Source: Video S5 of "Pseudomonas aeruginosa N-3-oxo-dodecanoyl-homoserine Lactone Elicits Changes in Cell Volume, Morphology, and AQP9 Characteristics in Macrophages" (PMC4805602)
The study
The authors treat human primary macrophages, grown from blood-donor monocytes for 7-8 days, with 3O-C12-HSL, a quorum sensing signal molecule of the bacterium Pseudomonas aeruginosa. They study cell shape, area and volume, and the water channel aquaporin 9 (AQP9).

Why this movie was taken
It is the combined-treatment condition in a set of five live 2D movies; the others show vehicle control (0.02% DMSO), 10 µM signal, 50 µM signal, and inhibitor alone. Here the cells received 50 µM 3O-C12-HSL and 25 µM HTS13286, an AQP9 inhibitor, at the same time. No bacteria were added. The cells sit on a dish and were filmed with a JULI bench-top microscope inside an incubator at 37°C, 5% CO2. The image is a single greyscale panel; no fluorescent marker is described for this imaging. One frame was taken per minute for 3 h (180 frames). No scale bar or clock is visible in the frames supplied.

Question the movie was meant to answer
How do the area, shape, protrusions and movement of macrophages behave over 3 h when the signal molecule and the AQP9 inhibitor are present together?

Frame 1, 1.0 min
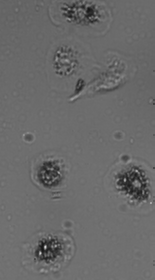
These are human macrophages matured from blood monocytes, adherent phagocytes that patrol by pushing out thin actin-driven sheets (lamellipodia), gripping the substrate and pulling up the rear. Five of the six cells are spread like fried eggs: a thick centre crowded with refractile granules, probably lysosomes, other vesicles and lipid droplets around the nucleus, sits inside a thin, almost organelle-free skirt whose edge is only faintly outlined. The sixth is polarised, with a broad rounded end and a narrow tail that looks like a trailing uropod, touching or overlapping the wide lamella of its neighbour. Contrast here is unlabelled and comes from refraction, so neither AQP9 nor actin can be seen directly.

3O-C12-HSL is a lipophilic bacterial signal that can enter mammalian cells. AQP9 passes water and small solutes such as glycerol; in other motile cells, local water entry through aquaporins is thought to swell the membrane at the front and make room for actin to polymerise. The experiment asks whether cells with AQP9 inhibited by HTS13286 still change area, protrusion and movement when they meet the signal.

One minute in, the cells are attached and intact, without obvious blebbing or collapse. This is the near-baseline state; one frame cannot yet reveal a drug response.

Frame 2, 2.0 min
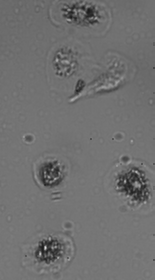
Most of these macrophages hold their shape over this minute: the polarised cell keeps its tail tip anchored and the other broad skirts keep nearly the same outlines. Edges look slightly crisper, probably from focus, so this should not be read as new spreading.

The smallest spread cell, in the middle of the group, is the exception. Its granule-packed centre has shifted slightly away from one flank and its granules have rearranged, while the skirt edge on that flank has drawn in a little relative to fixed marks on the dish. This fits a small actomyosin-driven pull on the cell body, with vesicles carried along or moved by motors on microtubules. Ordinary macrophage fidgeting would look the same, and one step is too little to call directed migration. No cell shows obvious swelling or collapse, so there is still no clear response to 3O-C12-HSL plus HTS13286.

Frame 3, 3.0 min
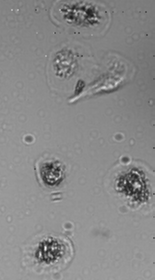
The smallest macrophage keeps pulling in, so the retraction noted last minute now spans two intervals and looks less like a passing fidget. Its skirt edge has moved closer to the granule-packed centre along one side and the adjoining lower margin, widening the gap to a fixed mark on the dish, while the granules inside have rearranged again. Probably adhesions along that margin are releasing and actomyosin is drawing the lamella back faster than new actin extends it. No opposing edge clearly advances, so this is local retraction rather than migration. Water loss could also shrink a cell, but a flat outline cannot show volume.

The smallest cell is probably no longer quite alone. The lowest cell's flank on the side away from its broadest skirt has begun to edge in, and the polarised cell's broad front and the uppermost cell's outer flank have moved by a barely measurable amount. These steps are much smaller than the smallest cell's and could still be ordinary margin fluctuation. The polarised cell keeps its tail tip in place; its brighter ridge comes mostly from changed illumination. The neighbour and right-hand cell hold most of their outlines. A retraction just starting, in one field, cannot be assigned to 3O-C12-HSL or HTS13286.

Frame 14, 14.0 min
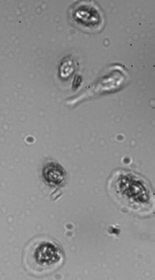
Retraction has spread from one macrophage to the whole group, so the early pull-in of the smallest cell now looks like the first of a shared response rather than isolated fidgeting. The fastest withdrawal comes at about 4-8 min. The smallest cell loses most of its flank skirt by about 6 min, and the uppermost cell snaps in along one flank at 4-7 min, then draws in steadily. The right-hand cell pulls its outer and upper margin inward at about 5-8 min, leaving a bright ridge close to its repacked granules; it keeps a wide skirt only on its inner and lower sides. The lowest cell retracts mainly on one side and becomes rounder. The polarised cell's neighbour withdraws nearly all its broad lamella by 12-14 min, leaving a small oval body. The polarised cell narrows its broad front into a ridged edge, yet its tail stays extended.

Probably lamellipodial actin assembly is falling behind actomyosin contraction and adhesion release, sweeping vesicles inward. The near-synchrony suggests a common trigger: 3O-C12-HSL, HTS13286, both, or handling stress. Smaller footprints need not mean lost volume, because rounding cells can grow taller. There is no obvious blebbing or lysis.

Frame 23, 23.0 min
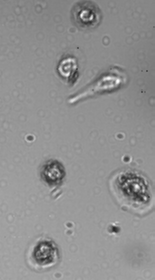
Retraction is now finishing in the cells that still had skirt to lose. The lowest macrophage draws its broad lamella steadily inward, and the uppermost cell loses its oval outline, becoming rounder with its granules gathered around a bright centre. The two cells that collapsed first stay compact, their bodies slightly broader and rounder but without a new thin lamella, so the contraction is sustained rather than a brief flinch.

The polarised cell now gives way at both ends: its splayed tail tip pulls in early to a blunt knob, then its front ridge shrinks back. It is shortening in place, not migrating. Adhesions are probably releasing under actomyosin tension without renewed actin protrusion.

Its neighbour also draws a small dark body against its side. This body lay within the neighbour's broad lamella before that sheet withdrew, so it may simply be carried in with the retracting membrane; engulfment is not shown. The right-hand cell, already trimmed on its outer flank, still keeps a skirt elsewhere, and even that margin creeps inward. It therefore shares the response but retains more contact, perhaps through stronger adhesion. Volume and the separate contributions of signal and inhibitor remain unresolved.

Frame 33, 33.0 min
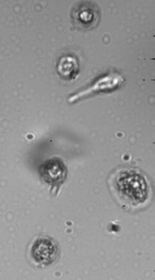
The macrophages have largely stopped collapsing and are settling into compact, rounded forms, with slower residual tightening. The right-hand cell continues the retraction it began earlier: the remaining skirt on its inner and lower sides narrows, and its granules gather into a more even oval. It keeps a rim, so its response is less complete than the others' rather than absent. The lowest cell also becomes more concentric as its lopsided skirt narrows. The polarised cell loses more of its front, while its blunt tail tip stays fixed, consistent with contraction against a remaining rear adhesion.

Its neighbour pulls the dark side body almost into its rounded outline. This could be uptake or reabsorption of a retracted process; overlap alone cannot show engulfment.

The smallest cell broadens slightly without making a lamella, perhaps by relaxing or flattening. The paired bars at its lower edge swing abruptly at 33 min, turning together with their spacing unchanged. That is how a small stiff particle held by the cell would move, although out-of-focus material passing overhead may have disturbed it. No cell shows renewed spreading or migration.

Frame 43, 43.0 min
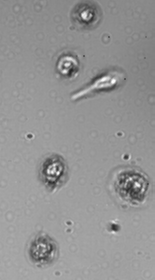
The collective contraction has given way to modest, local remodelling, and the first hints of renewed protrusion appear. The smallest macrophage changes most: its smooth round body lengthens, and a thin, uneven fringe forms around it from about 36 min, probably as weak actin assembly ruffles the margin. The paired bars below are drawn up against its lower end until only their tips show. They moved as a rigid pair before this, so a small particle pulled in by the cell is likelier than a retraction fibre, which would normally run outward to an anchor point; a folded process is still possible, and uptake is not shown.

The polarised cell regains a faint, thin fan at its broad front, clearest from 40 min, as its tail tip slips slightly forward. This suggests renewed front-rear activity, but its body barely moves, so it is not yet migrating. The right-hand cell keeps churning its granules and its skirt stays uneven; the other cells remain compact, with at most slightly wider margins.

Continued shape change argues against a dead or fixed state. Slight recovery could reflect adaptation to either compound or to handling; a wider outline does not show greater volume.

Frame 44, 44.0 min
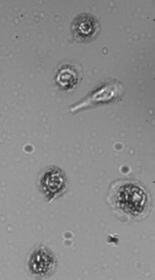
The macrophages have not visibly moved or changed shape in a way that can be trusted over this minute. Every cell, along with the dish marks between them, shifts by the same amount in the same direction, so the dish or field was displaced; focus changed too. The polarised cell keeps its tail-to-front length and its distance from its rounded neighbour, so the jump is not migration.

The new focal plane shows the thin margins more clearly. The right-hand cell has an uneven, lobed skirt around its granule-packed centre, supporting the idea that it kept more substrate contact than the others. The smallest cell still ends below in a short pointed bar, the visible end of the pair it drew against itself; this could be a held particle or a retracted process, and the sharper view does not decide between them. The polarised cell's faint front fan persists, probably a weak lamella. None of these margins can be called newly extended, and apparent area should not be compared across this step as a response to 3O-C12-HSL or HTS13286.

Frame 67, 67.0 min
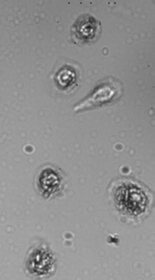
The macrophages are regaining thin margins without regaining their original spread, which strengthens the case for partial recovery after the collective contraction. The polarised cell's neighbour, nearly bare earlier, now has a faint, angular veil around its compact body, and the lowest cell gains a slightly fuller margin. Weak actin-driven protrusion is probably restarting while the cell bodies stay contracted.

The uppermost cell breaks its symmetry: from about 58-62 min dark granules gather into a knob at one pole, before any clear lamella has formed opposite. This may mark a future rear, but granule crowding alone does not establish polarity.

The smallest macrophage takes the pointed bar almost fully under its lower end, and its granule-packed centre shifts away from the right-hand cell as a thin rim appears on the leading flank. This is a small displacement, not sustained migration. The polarised cell draws its blunt tail forward and broadens its front fan, but the front makes little net advance, so it is shortening and remodelling.

The right-hand cell withdraws one skirt lobe while its granules spread outward, perhaps as its centre flattens. Recovery from handling or adaptation to the compounds could explain this; neither AQP9 activity nor volume is visible.

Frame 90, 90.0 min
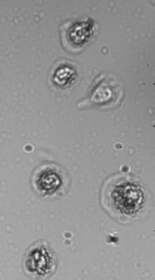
The macrophages move from thin fringes to real respreading, with some becoming polarised, so the partial recovery is strengthening. The uppermost cell shows it best. Its granular knob already marked one pole; now a small lobe appears on the opposite flank by about 71-75 min and widens into a smooth lamella by 82 min. Its granule-packed body then shifts toward the lamella by about a third of its own width relative to dish marks, with the knob still at the rear. This is the clearest hint so far of migration, probably actin pushing the front while contraction brings up the rear.

The right-hand cell steadily extends its skirt toward the smallest macrophage, reversing its earlier lobe loss. The smallest cell absorbs its lower point into a more even rim.

Mostly after 82 min, the polarised cell shortens its tail as its body flattens and its lamella fans sideways; the front barely advances. Its neighbour widens its angular veil until about 74-80 min, then lets part of it back, so its protrusion is not yet stable. The lowest cell changes little.

Actin-driven protrusion therefore remains possible in both compounds, but the degree of AQP9 block is unknown, and wider footprints need not mean swelling.

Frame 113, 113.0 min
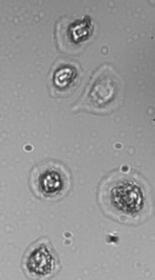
The macrophages are now respreading as a group, and mostly in place: thin margins widen while the granule-packed bodies barely move. The polarised cell changes most. From about 98 min it pushes an apex out sideways, and by 109-113 min a thin sheet fills the angle between apex and tail, leaving a flat, roughly triangular cell. Its body has lost contrast, as expected of a thinning cell, and the tail tip creeps slightly outward instead of being pulled in. Actin protrusion and new adhesion are probably outpacing contraction, weakening its polarity.

The uppermost cell extends its lamella further, but its body tightens near the rear knob without following, so the migration hinted at earlier has stalled. The smallest and right-hand cells rebuild more complete skirts, the neighbour widens an angular margin, and the lowest cell forms a pointed lobe.

The cells are thus returning toward the fried-egg form while both compounds are presumably still present, suggesting adaptation, compound loss or recovery from handling. Larger area with flattening does not require greater volume.

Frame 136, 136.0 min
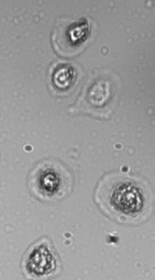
The macrophages keep respreading, but more slowly, and margins now widen in some places while others are withdrawn. The uppermost cell extends its smooth lamella steadily until the edge meets, or nearly meets, its compact neighbour by 132-136 min. Its granule-packed body shifts slightly the same way and the rear knob draws in, so the stalled movement resumes weakly, probably as contraction takes up the rear behind an actin-driven front.

The formerly polarised cell redistributes its sheet: the apex built earlier blunts and recedes from about 121 min, while the margin opposite it extends into a new corner and the tail tip broadens. Its thin body rounds but barely travels, suggesting competing protrusions without a stable front.

The smallest and right-hand cells widen their skirts modestly around granule masses that become more central or compact, restoring much of the fried-egg form. The lowest cell and the neighbour change little. Spreading thus continues after exposure to both compounds, though remaining AQP9 activity and cell volume are still unknown.

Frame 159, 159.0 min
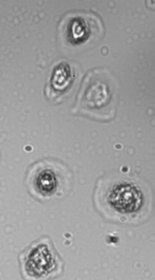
The macrophages have nearly stopped gaining area and are instead redirecting where they protrude. The uppermost cell reverses its polarity. From about 144 to 151 min a lamella grows around its former rear, absorbing the granular knob. After 151 min its old front, which had met or nearly met the neighbour, pulls away, leaving the new sheet on the opposite side by 159 min. This resembles contact inhibition of locomotion, known in other macrophages, but spontaneous repolarisation is possible. Its body turns and shifts only slightly, so the earlier migration was not sustained.

The neighbour elongates and pushes out a thick, textured lobe on its far side, mostly at the end, probably an actin ruffle. The formerly polarised cell fills in its flank facing the neighbour and draws its tail tip in slightly, becoming four-sided. The lowest cell also gains corners, while the smallest and right-hand cells keep their skirts.

Cortical actin and adhesions thus remain dynamic late in combined exposure; residual AQP9 activity and volume stay unknown.

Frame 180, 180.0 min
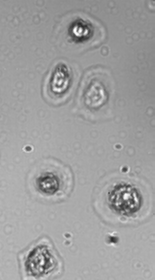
By the end of the three hours the macrophages are consolidating their spread shape rather than gaining much area. The neighbour shows this best: its thick, textured lobe smooths by about 169 min into a thin, even rim around the oval body, as if a ruffle had settled and adhered as lamella. It faces the formerly polarised cell across a narrow gap without either visibly advancing over the other. That cell's lower corner becomes less distinct while its granular centre tightens slightly, suggesting a modest rebalancing toward contraction.

The uppermost cell keeps its reversed polarity. Its lamella stays on the side away from its old front, narrows to a blunt point by 173-177 min and then rounds again, while the body edges a short way after it, mostly before about 172 min. Actin protrusion has probably settled at the new front, although so small a step is not sustained migration. The right-hand cell rounds into a fried-egg form; the smallest and lowest cells change little.

The group thus contracted early, then largely respread with little net migration. The vehicle movie of the same series shows no comparable group collapse, so handling alone is a less likely cause of the contraction, but one field per condition cannot assign either phase to 3O-C12-HSL or HTS13286, and volume remains unmeasured.

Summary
Macrophages set their footprint by balancing actin-driven lamellipodia and adhesion against actomyosin contraction. Here that balance probably tipped twice. At 1 min, five cells had broad skirts around granule-packed centres and one was polarised with a tail. The smallest cell began retracting at 2-3 min and the others followed, fastest at about 4-8 min. By 14 min all had lost skirt or front, and by 33 min most were compact, while the right-hand cell, trimmed on its outer flank at 5-8 min, kept a rim elsewhere. Thin fringes returned from about 36-43 min, clear respreading began around 71-90 min, and by 113 min most cells had skirts again. The polarised cell shortened its tail and flattened into a triangle, then a four-sided form. From 136 to 180 min area gain slowed and protrusions were redirected: the uppermost cell reversed polarity at 144-159 min and kept the new front to the end. Retraction followed by protrusion shows that the contractile and protrusive machinery still worked.

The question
The movie answers this partly. With signal and inhibitor together, footprints shrank early (1 versus 14 min), stayed mostly small at 44 min, then widened by 113 and 180 min. Recovery was uneven: the smallest and right-hand cells regained roughly their starting spread or more, although the right-hand cell was partly outside the field at first, and the polarised cell's neighbour did not regain its original broad lamella. Protrusions thinned or withdrew, then returned as rims, fans and changing corners. Movement was mostly local, with little net migration; the shared jump at 44 min is field displacement. The inhibitor therefore did not abolish spreading. At this dose it almost completely blocked water-driven protrusions in human macrophages in other work [PMC3616121], but its AQP9 block here is unverified.

The companion movies help only a little. With vehicle, most cells kept skirts through the first half hour, although some margins shifted and one long tail shortened. With signal alone, the most widely spread cell narrowed over about the first 26 min and widened again from about 44 min, while several others spread. With inhibitor alone, skirts and tails were also lost early, in poorer focus. Handling alone is therefore a less likely cause of the collapse, but one field per condition, different starting shapes and no volume readout prevent attribution to either compound.

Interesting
The cells contracted nearly together, then respread, with the right-hand cell less completely affected. This could be transient signalling or compound loss; a handling effect is less likely given the vehicle movie. The pattern is clear; its cause is uncertain. Replicate fields, washout or re-dosing, and live myosin and actin reporters would help separate these.

The uppermost cell met, or nearly met, its neighbour by 132-136 min, built a lamella at its old rear, then withdrew the old front and shifted slightly toward the new one. Contact inhibition of locomotion, described in fly macrophages [PMC4398973], is possible, but my confidence is low from one encounter, especially as the new lamella preceded withdrawal. Tracking many collisions against isolated cells would test it.

Two small objects were drawn in by cells. A dark body, at first within the neighbour's broad lamella, came against its side between 14 and 33 min and is no longer separate at 44 min. A pair of bars beside the smallest cell turned as a stiff unit and was drawn under its edge by about 43-67 min. Each could be a particle or, less likely for the rigid pair, a retracted process. Their loss as separate objects is fairly sure; uptake is not. Membrane labelling, confocal sections and pH-sensitive particles would distinguish them.

